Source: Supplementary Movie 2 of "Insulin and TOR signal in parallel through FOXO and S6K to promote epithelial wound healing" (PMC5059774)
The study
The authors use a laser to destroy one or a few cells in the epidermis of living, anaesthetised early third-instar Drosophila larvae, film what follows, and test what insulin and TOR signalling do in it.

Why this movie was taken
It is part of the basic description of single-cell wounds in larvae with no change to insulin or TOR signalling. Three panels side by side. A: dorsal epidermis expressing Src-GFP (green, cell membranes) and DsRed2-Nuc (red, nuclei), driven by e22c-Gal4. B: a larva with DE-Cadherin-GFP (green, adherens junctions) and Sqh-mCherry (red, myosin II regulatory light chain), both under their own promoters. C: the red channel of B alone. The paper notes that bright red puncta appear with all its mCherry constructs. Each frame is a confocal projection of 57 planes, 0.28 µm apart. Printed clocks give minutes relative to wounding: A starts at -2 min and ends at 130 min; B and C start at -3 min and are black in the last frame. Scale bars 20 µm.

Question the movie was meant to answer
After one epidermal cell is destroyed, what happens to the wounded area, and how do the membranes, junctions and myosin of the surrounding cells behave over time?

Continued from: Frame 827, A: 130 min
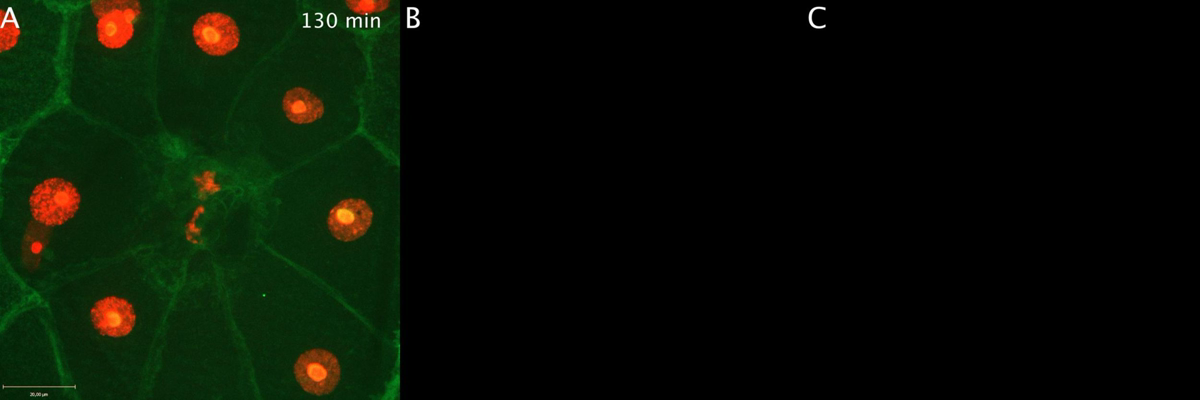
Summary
Larval epidermal cells form a sealed, non-dividing sheet, so the neighbours must cover a lost cell. By 2 min the killed cell had lost most of its Src-GFP and its nucleus had collapsed. In the other larva, the DE-Cadherin outline widened by about 6%, then shrank; myosin appeared on the neighbours' edge from 6 min, formed a nearly continuous ring by 12 min and peaked at about 30 to 50 min. Breaks near vertices by 36 min suggest that each neighbour builds its own cable segment. In the Src-GFP larva, patchy extensions at 12 min became a lamellipodial fringe by 24 min, the compact border lost a quarter of its area by 42 min, and spreading sheets left only small bare pockets by 98 min. These shrank a little further until about 112 min and then held to 130. The cable frayed from about 100 min and was almost gone by 150, when the cadherin vertices enclosed about a third of the killed cell's original area. Radial contacts held throughout.

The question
The movie answers this partly. The wounded area is gradually covered by ruffling membrane sheets while the neighbours stay attached (A: 12, 24, 42, 62 and 98 min). Junctions at the edge become fragmented, persist mainly near vertices and move inward at about 5 µm² per minute up to 120 min (B: 18, 63, 93, 120, 150). Myosin assembles into a ring, resolves into arcs and then largely disappears, although bleaching may exaggerate its loss (C: 6, 12, 36, 63, 120, 147). Final sealing is not shown: a dark pocket remains at 130 min, and B ends without a complete junctional network. Membranes and myosin were filmed in different larvae, so their timing cannot be matched exactly, nor their contributions separated.

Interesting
First, closure in B keeps nearly the same pace from 18 to 120 min while edge myosin rises and then falls about fivefold. Closing speed therefore does not follow the amount of visible myosin; spreading sheets, or weak residual myosin against falling resistance, may carry the later phase. In larger larval puncture wounds, spreading was led by lamellipodia with no multicellular cable (PMC479041). I am sure of the pace but not its cause. Cut the remaining arcs late with a laser, or block Rac or myosin acutely, with a membrane marker in the same larva.

Second, myosin-rich bodies come and go near the wound (9–18, 33–72, 111–114 and 147 min), yet in the other larva the dead nucleus persists to 130 min. If they are haemocytes, which in larvae are captured from circulation (PMC8728012), brief visits may not bring rapid clearance. Another movie of this study (Supplementary Movie 7) shows neighbouring epidermal cells taking up remnants of the killed cell, so they may do much of the clearing. This is tentative. Film a haemocyte marker with labelled nuclei, with and without haemocytes.

Third, nucleolus-like DsRed2-Nuc cores stand out more with time, even in cells not touching the wound. Some nuclei already had cores at -2 min, and much of the contrast comes from the surrounding nucleoplasm dimming while the core stays near saturation. In another movie with these reporters, cores are present before wounding. A wound response is therefore not shown; bleaching or imaging stress is as likely. Film unwounded larvae identically, below saturation, with a fibrillarin marker.

